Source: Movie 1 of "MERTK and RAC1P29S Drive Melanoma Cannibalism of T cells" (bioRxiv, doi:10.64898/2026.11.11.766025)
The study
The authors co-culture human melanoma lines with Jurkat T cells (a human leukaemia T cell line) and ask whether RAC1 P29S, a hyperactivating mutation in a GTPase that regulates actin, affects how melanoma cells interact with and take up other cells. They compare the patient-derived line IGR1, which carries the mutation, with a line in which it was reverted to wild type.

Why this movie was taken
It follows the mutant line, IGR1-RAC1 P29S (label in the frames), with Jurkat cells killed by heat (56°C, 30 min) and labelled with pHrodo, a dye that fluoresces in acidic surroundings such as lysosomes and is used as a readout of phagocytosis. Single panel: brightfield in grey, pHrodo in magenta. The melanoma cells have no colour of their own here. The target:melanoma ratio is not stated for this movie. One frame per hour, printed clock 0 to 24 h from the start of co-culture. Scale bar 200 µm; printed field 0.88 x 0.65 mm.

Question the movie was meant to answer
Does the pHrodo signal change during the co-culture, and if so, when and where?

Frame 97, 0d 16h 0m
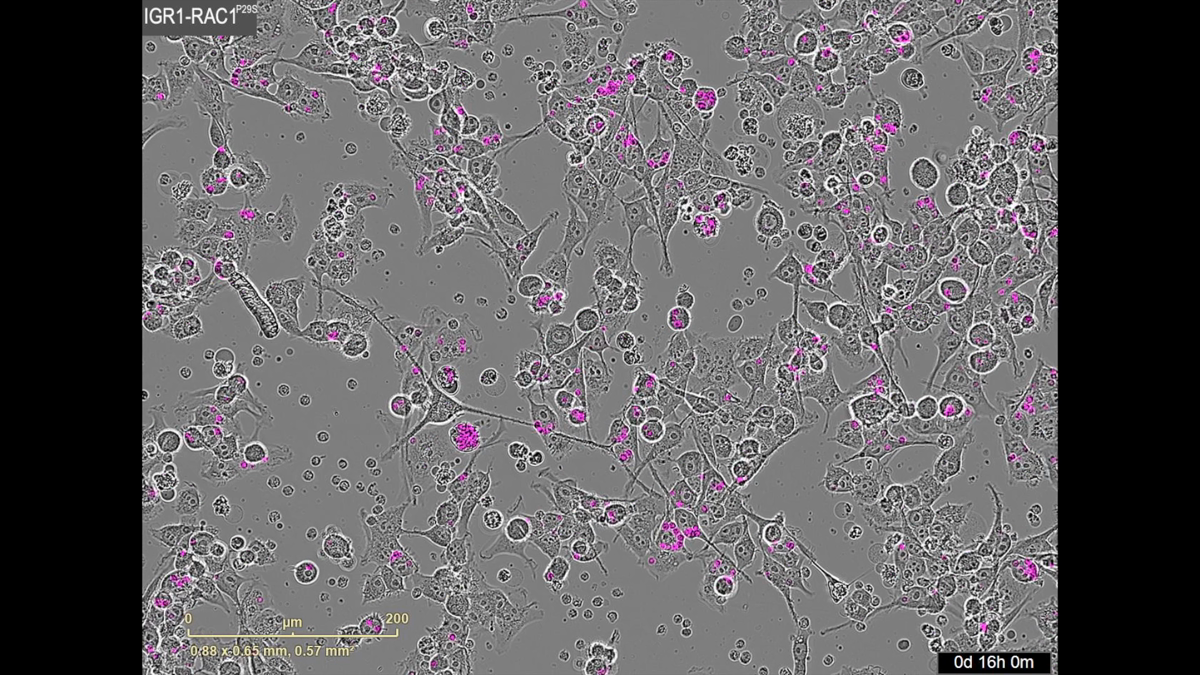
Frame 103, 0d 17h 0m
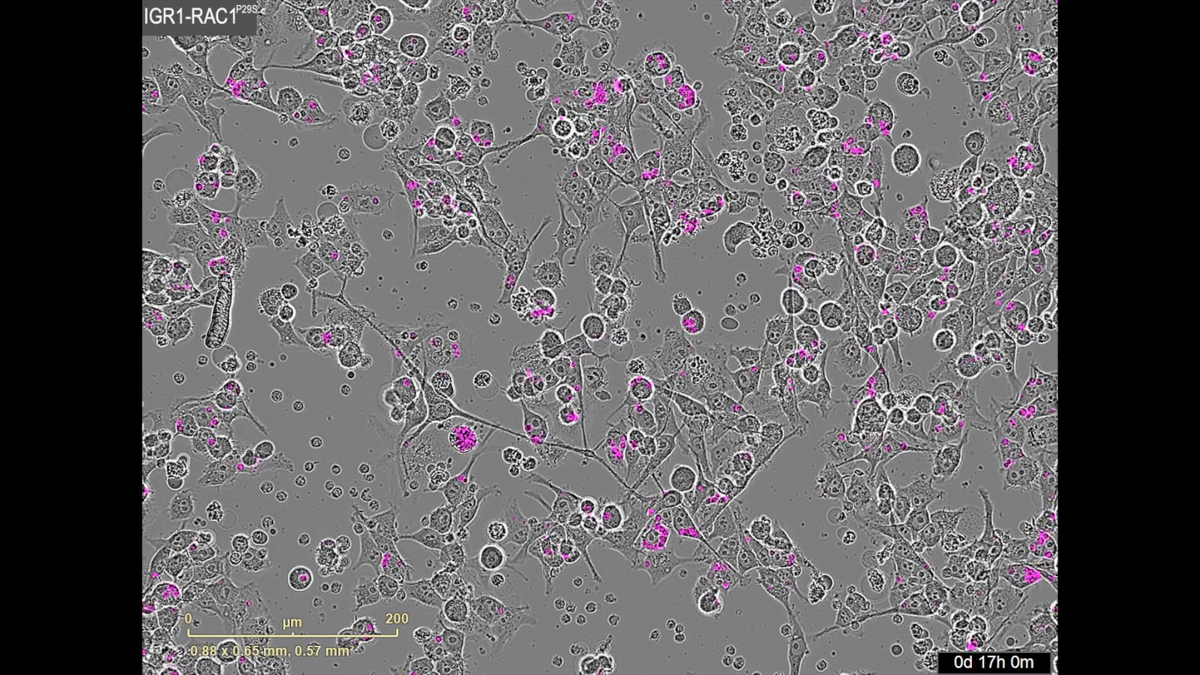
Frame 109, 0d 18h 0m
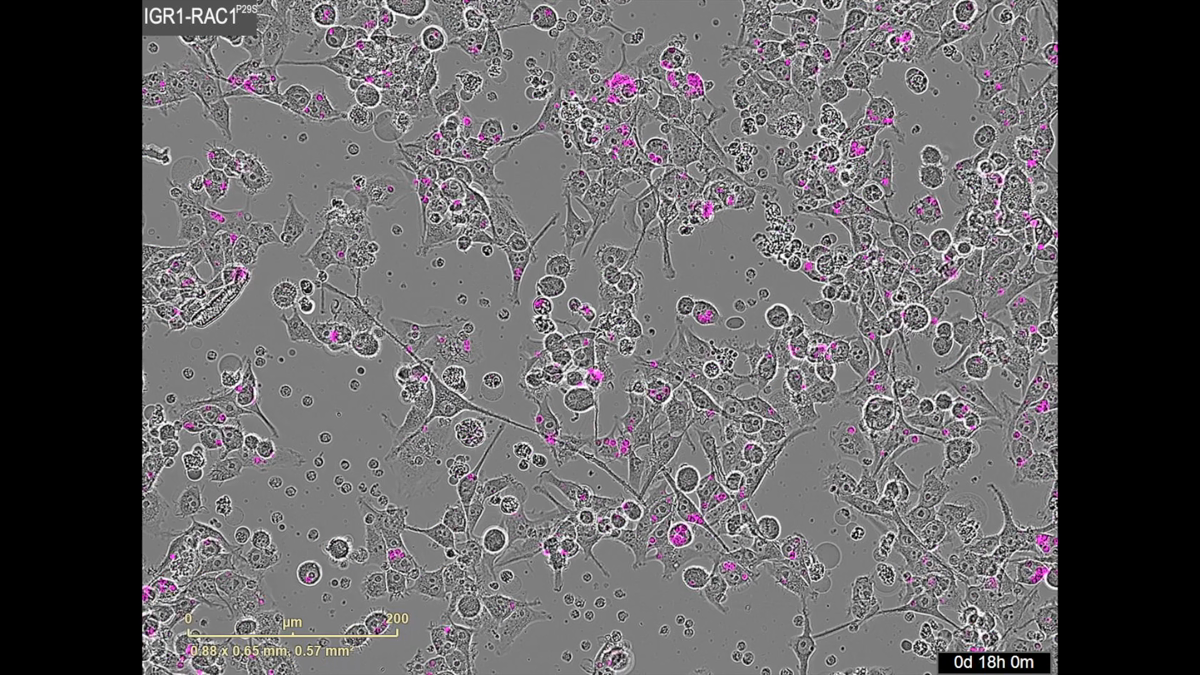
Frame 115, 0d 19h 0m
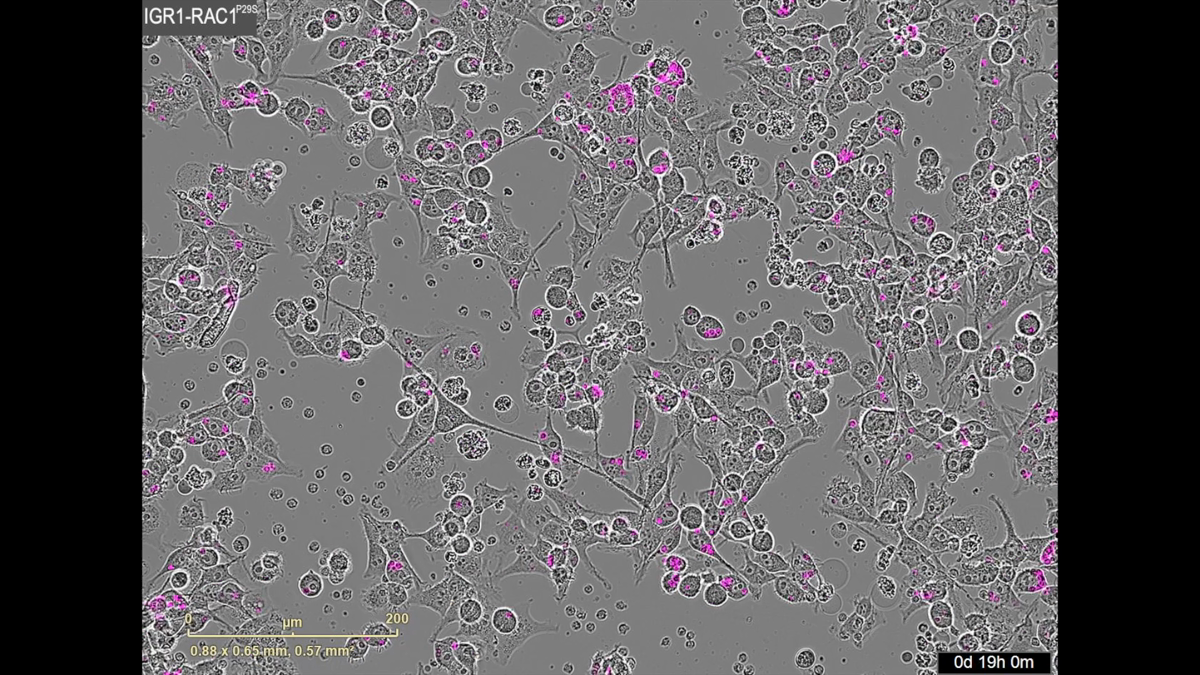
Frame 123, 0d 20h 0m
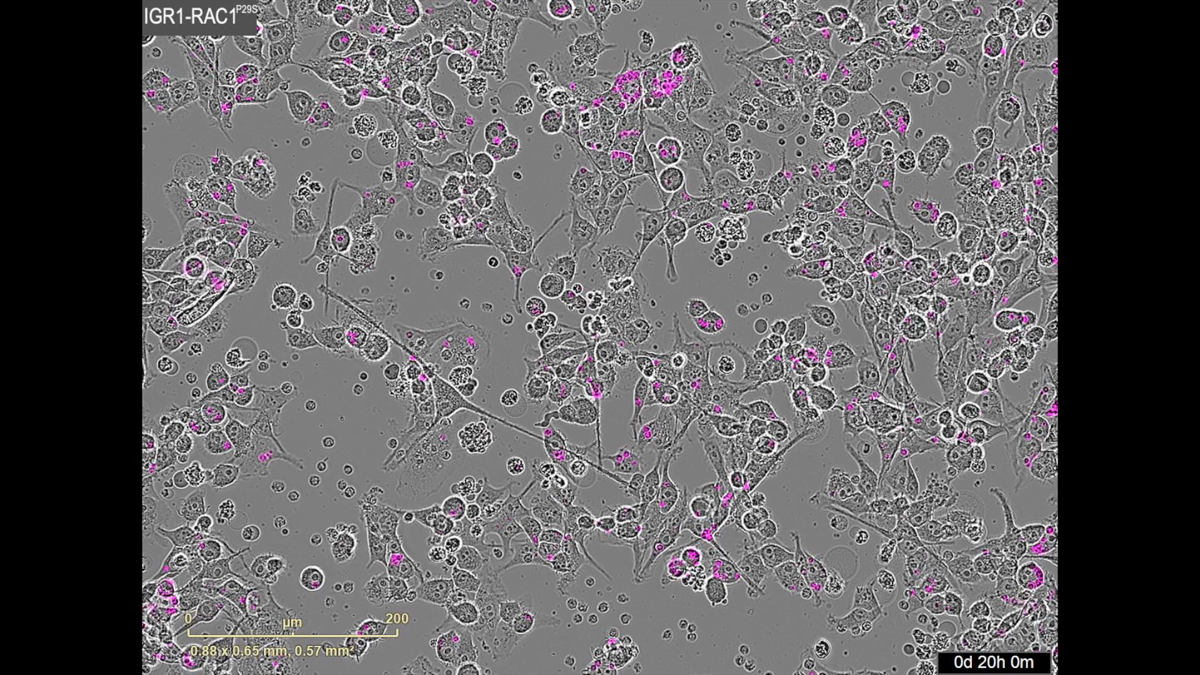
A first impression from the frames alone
The most loaded cell loses nearly all its pHrodo signal within one hour while the cargo-bearing body stays in place. Seen: the packed cluster gathers into one sphere at 16 h and is still bright at 17 h. By 18 h it is almost dark, and it stays dark to 24 h as a knobbly body of similar size in nearly the same place. Small positive spots in the adjacent flat cell remain, as do other loaded spheres, so a general focus or exposure fault is unlikely. Known: pHrodo dims when pH rises, and digestion alone should not neutralise a lysosome. Inference: many compartments lost acidity almost together. That points to a whole-cell event, such as host membrane rupture, energy failure of proton pumps or a lysosomal permeabilisation cascade, rather than prey being digested one by one. It suggests an upper limit to how much a non-professional eater can hold. It also means that falling pHrodo area can hide host death.

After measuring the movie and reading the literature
Prey-packed cell goes dark, probably by dying
In one movie, one melanoma cell packed with dead T cells rounds up and then loses over 90% of its acid-dependent glow in a single hourly step while its body stays in place and turns knobbly, as does one lightly loaded neighbour; this looks like the eater dying, but no death marker was used and no link to how much it ate is shown.

What cannot be tested comes first. This movie has no death dye, no melanoma label and no pH-insensitive prey dye, and only one real image per hour. That the eater dies is inferred.

What is seen is clear for one cell. By 12-15 h it holds a crescent of acidified T-cell corpses, the brightest spot in the field. At 16 h the crescent is one sphere about 29 µm across, and it is still bright at 17 h. At 18 h a sphere of the same radius sits beside the same long process with 93% less signal; by 20 h more than 99% is gone. It turns knobbly and never respreads. About a third of the signal had already gone, or was hidden, at rounding, so the loss is steep rather than a single step.

It is not a camera fault. Over that hour the other 44 of 45 tracked spots kept more than 30% of their signal, with a median of 88%, and sharpness was stable. A second cell follows the same order, 7,850 to 895 units in an hour, with about a tenth of the load. A third, in a crowded clump, is ambiguous.

pHrodo reports acidity, so a whole cluster darkening together points to failure of the cell around it. Death of the eater is the best reading, about 75% for this cell. Ejection of the cargo as a clump is the main rival. Whether membranes leaked or pumps stopped is untested. The precedent is direct: macrophages carrying pHrodo-labelled tubercle bacilli lose the signal when a dye marks death (PMC5319838). Phagocytic microglia also die young, after rounding (PMC11524473). Only the setting is new here.

The claim of an upper limit to load is not supported. Only 1 of 86 observations of heavily loaded spots showed in-place loss. The second cell was lightly loaded. Another cell, about 60% as bright, rounded, respread and stayed bright. Knobbly bodies also appear in the wild-type movie, where almost nothing is eaten.

The readout point survives only modestly. This body makes up 38% of the field's fall at 17-18 h, but its signal is 17% of the fall from 15 to 24 h, and the paper's 10:1 curve does not fall. The paper assigns the plateau to lack of targets. Figs 1, 4, 6, S1 and the text and supplement passages returned show no eater death. A death dye and a pH-insensitive prey label, at minutes per frame, would decide it.

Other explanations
1. Cargo ejected as a packed clump that loses acidity outside, host crawling away: about 15%. For: a flat granular cell stays just lower left throughout, and host outline at 15-16 h cannot be drawn without a label. Against: one smooth sharp outline, and signal stays bright at least 1 h (16 and 17 h images) after the sphere forms.
2. Lysosomal leakage in a cell still alive, death following: about 5% as a distinct event. For: knobbly surface sharpens after the loss (18-20 h). Against: rounding came first. Cannot be resolved at 1 h.
3. Replacement by an unrelated dark clump: about 2%. Against: same radius and place beside fixed landmarks.
4. Digestion or dye breakdown: about 2%. Too steep here, but may explain much of the slow field decline.
5. Focus, exposure, bleaching: under 1%; 44 of 45 peaks stay above 0.3 over the same hour.
6. Mitotic rounding: under 1%; never respreads.

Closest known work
Nearest: PMC5319838 (opened, passages; Mahamed 2017, eLife). Macrophages with pHrodo-labelled M. tuberculosis: signal falls to near background at DRAQ7-marked death (74 cells); death probability rises with load. Same: cargo acidity lost suddenly when the host dies. Differs: live toxic pathogen, professional phagocyte, death proven. Left as new: only the setting (melanoma cell, heat-killed T cells), in 1 full and 1 lighter case, death unproven.
PMC11524473 (opened, passages; Gordon 2024, PLoS Biol): zebrafish microglia that become phagocytic live shorter; dying ones round up and burst. Same: eater dies after eating, rounding first. Differs: in vivo, no pH reporter in passages read.
PMC11024195 (not opened, abstract): tandem probe separating engulfment from acidification; bears on the readout.
PMC13079925 (not opened, abstract): hyperactive Rac kills the prey, the opposite partner.
PMC9632905 (not opened, abstract): engulfment steps in senescent tumour cells; host death not mentioned in the opening shown.

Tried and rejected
Search of registered pHrodo peaks, 8-24 h, found 10 one-hour ratios below 0.35. Nine were inspected: 1 is the main cell, 1 (717,205) is the third candidate, the others mostly moved, rounded or left; one (687,362 at 9 h) was not inspected. The search missed the second cell.
My earlier draft called another group 'comparably loaded' from a 30-px disc (72,672 at 20 h). That disc held two cells; one cell gives 45,862, so the counterexample is weaker and is now stated as about 60%.
Outlines of the sphere by thresholding failed or merged and were replaced by a circle fit. First crop was misplaced. Load bins count peak-hours, not cells, and include movement, so they are not a death rate.

